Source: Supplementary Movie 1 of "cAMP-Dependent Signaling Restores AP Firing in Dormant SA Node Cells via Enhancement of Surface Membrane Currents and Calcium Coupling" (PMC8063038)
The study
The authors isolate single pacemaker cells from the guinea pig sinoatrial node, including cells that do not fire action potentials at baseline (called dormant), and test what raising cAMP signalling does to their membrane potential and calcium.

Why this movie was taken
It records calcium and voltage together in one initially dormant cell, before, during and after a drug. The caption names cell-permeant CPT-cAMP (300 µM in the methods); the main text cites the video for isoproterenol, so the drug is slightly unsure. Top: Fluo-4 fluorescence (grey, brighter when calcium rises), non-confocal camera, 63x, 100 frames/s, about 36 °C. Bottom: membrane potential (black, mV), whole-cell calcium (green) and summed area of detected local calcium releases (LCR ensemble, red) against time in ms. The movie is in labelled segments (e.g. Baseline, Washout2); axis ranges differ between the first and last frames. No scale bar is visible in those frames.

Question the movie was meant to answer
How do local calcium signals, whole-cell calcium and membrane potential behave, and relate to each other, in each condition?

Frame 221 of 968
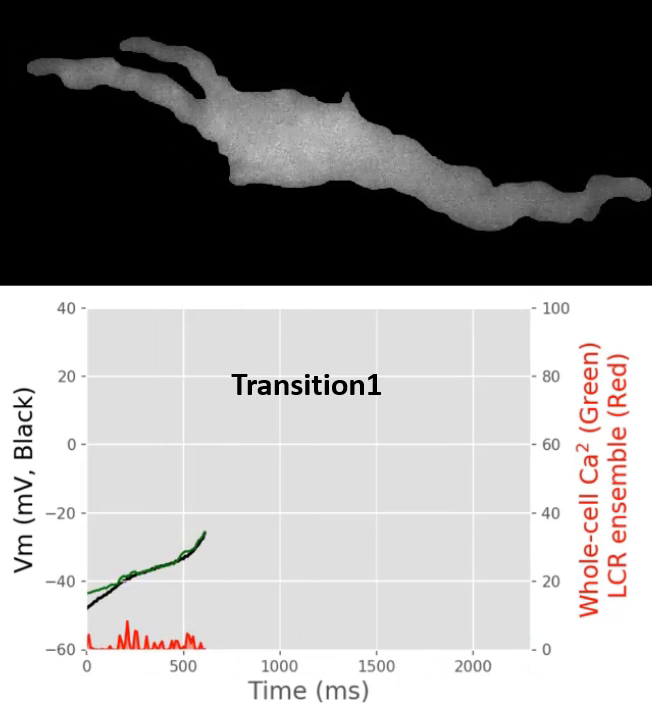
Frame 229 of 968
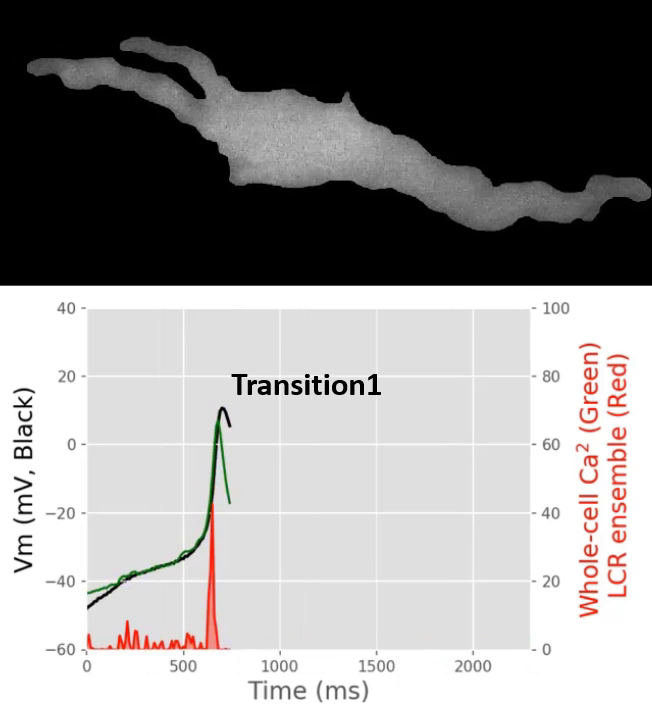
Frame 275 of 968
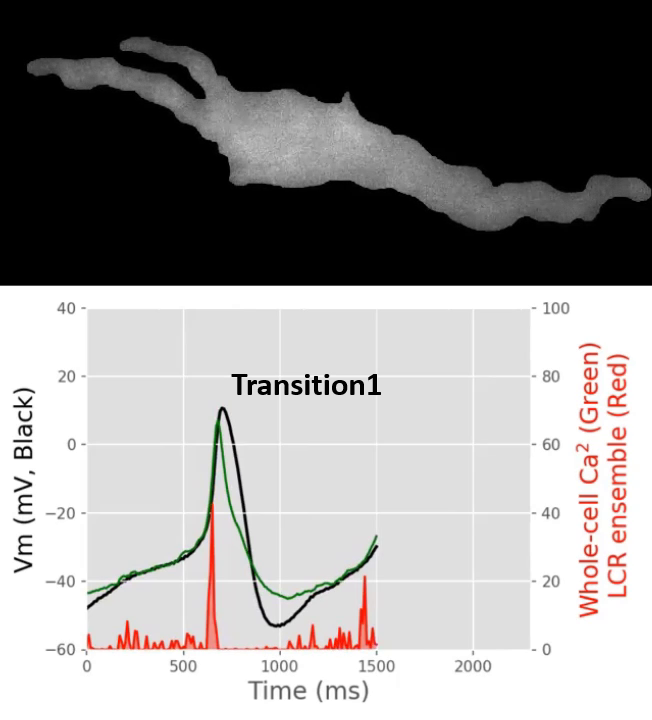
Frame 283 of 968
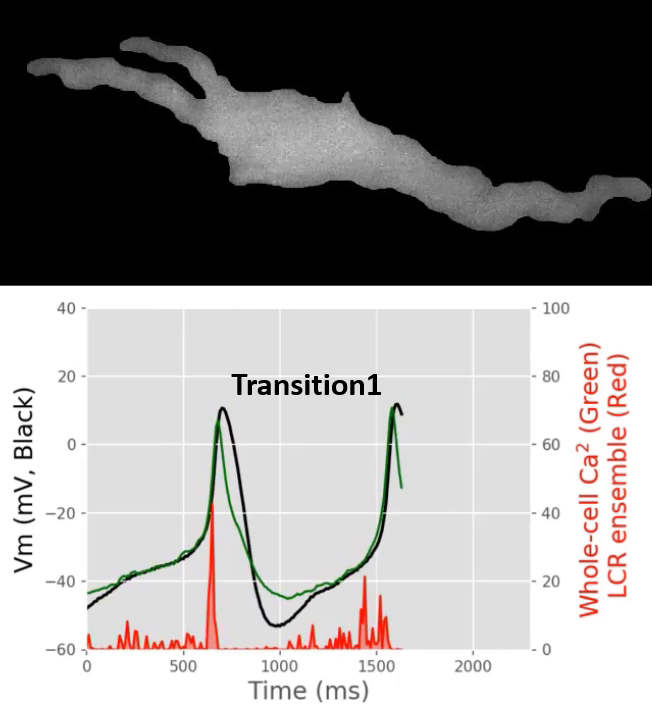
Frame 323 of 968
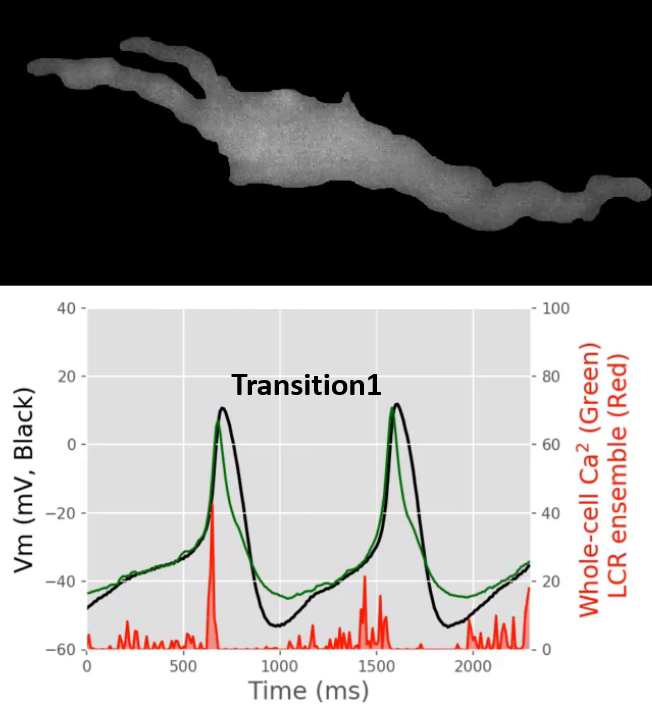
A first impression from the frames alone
Failed washout swings carry more detected local release than the first climb that succeeded. Seen: in Transition1 the plotted LCR ensemble stays at about 8 or less until roughly 600 ms, while voltage climbs from -48 to about -26 mV and fires. In Washout1 voltage first repolarizes to about -56 mV, which is deeper than in Transition1. It then climbs at a similar or faster early rate, with LCRs of about 20 near 840 ms and about 50 near 1180 ms, yet turns back at -38 and then -35 mV. Known: LCRs depolarize the cell through the exchanger, and L-type current must then regenerate. Inference: in washout the fault lies in late diastole, in the handover from release to L-type current between about -40 and -30 mV. It does not seem to lie in early diastolic current, and detected LCR area is not the limit. It also shows that one deep repolarization is not enough to restore firing, which weakens the idea that dormancy is only voltage inactivation at -35 mV. Caveat: LCR units and detection thresholds may differ between segments, and signal mass per event may have fallen.

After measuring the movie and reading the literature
Two failed pacemaker swings had ample calcium release
In one heart pacemaker cell losing its stimulating drug, two voltage swings failed to become beats although the authors' plotted local calcium release was no smaller than before two weak beats that succeeded, but my re-measurement could not confirm that it was truly larger.

What is missing comes first. No current was recorded in these climbs, raw images are unavailable, and there is one cell. The mechanism cannot be tested here, and my re-measurement does not confirm that failed swings carry more release.

A pacemaker cell fires when a slow climb becomes regenerative. Local calcium releases push it through sodium-calcium exchange, and L-type current takes over. The reader noted more plotted release in two failed washout climbs than in one successful climb.

The plotted values are as described. In Transition1 the first climb reaches -28 mV with release peaking at 8.5. In Washout1 two swings with peaks of 25 and 54 turn back at -38 and -34.5 mV. In swing 1 the slope is faster than climb 1 below -41 mV and slower above it. The figures, on one scale, keep the ranking.

The pixels are inconclusive. At matched voltage the two swings give 1.1-2.6 and 1.1-4.6 times the signal of climb 1, with intervals including 1 in nearly every setting. Swing 2 gives 0.6-1.7 times climb 2 and only 0.26-0.69 times climb 3. Over whole rises swing 1 falls below climb 1 (0.66-0.93). Noise is higher in Washout, and one edge event dominates swing 2.

Counting every drawn upstroke narrows the claim. Swing 2 exceeds the pre-take-off release of 3 of 12, swing 1 of 2 of 12. Under strong drug action 9 of 10 successes carry more release than either failure, and release precedes take-off in 11 of 12. Release therefore remains a plausible driver. What survives is a counterexample near the edge of firing: plotted area alone does not sort failures from weak successes.

The movie also stops early. Figure 6B shows the same cell firing at about 2.6 s, from about -44 mV, with release at most about 8 until roughly -32 mV, after a swing with a 54 event had failed. This is one event, read by eye. It supports the counterexample, shows that this stage of washout is intermittent failure, and means a deep start is not required. The failed swing from -56 mV shows a deep start is not enough.

Weak L-type regeneration is a reasonable inference. It fits small ICaL in dormant cells and mouse Cav1.3 data, and models without L-type current give subthreshold swings. Early release, outward current, or failed release escalation, which the authors favour for another cell, remain open. Calcium current does not separate responders from non-responders, and SR pump block prevents most awakening.

The source plots these traces but does not make this comparison. It is a modest new case of a known kind.

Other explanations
1. Timing or place of release (0.25). For: the 54 event came early, at about -42 to -41 mV, at one edge; slope then rose from 11 to 34 mV/s. Against: swing 1 had release at its crest and still turned back.
2. Outward current too large (0.15). For: slope falls while release continues. Against: unmeasured; plotted IK is near zero or negative at -40 to -30 mV in dormant cells.
3. Release too weak or not escalating, the authors' reading for Fig 4C (0.25). For: strong-drug successes carry more; release precedes take-off in 11 of 12; re-detected swing 2 is below climb 3 in 8 of 8 settings; swing 1 below climb 1 over the whole rise. Against: the Fig 6B success with smaller plotted peaks; climb 1 with 9.
4. Detection artefact. Noise, axis and one edge event can account for much of the plotted excess. The within-washout comparison shares one recording but is read by eye from a figure and rests on one event.

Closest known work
Nearest: PMC8063038 (source, opened): same traces, and failed ignitions in another cell with LCRs present. New here: only the comparison of plotted LCR in 2 failed washout swings with 2 weak successes and the next washout success, in 1 cell.
PMC8997967 (opened, passages): Cav1.3 block stops adrenergic firing in dormant mouse cells; no matched climbs in the passages read.
PMC9780451 (opened, passages): model cells with Ca oscillation but no ICaL give subthreshold swings only; the same principle in silico.
PMC9091312 (opened, passages): low-gCaL model tissue fails despite higher average SR pumping.
PMC13174630 (opened, passages; preprint): noise lifts subthreshold oscillations of dormant rabbit cells to firing; no washout.
PMC5612473, PMC3695077, PMC4327306 (openings only): LCRs and cycle length, not failure.

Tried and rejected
- The plotted excess at face value: not confirmed by voltage-matched re-detection.
- My own reading that the LCR burst follows take-off: fails in 11 of 12 upstrokes; withdrawn as general.
- Different display gain: equal. Added noise in Transition1 did not change results.
- Washout1 as lost firing: Fig 6B shows it fires at about 2.6 s.
- "First climb": the trace begins mid-climb at -47.5 mV, so its start and rank are unknown.
- A check ended in an error after listing segment boundaries.
- Searches on failed beats and bistability found no release-matched comparison in titles and openings.

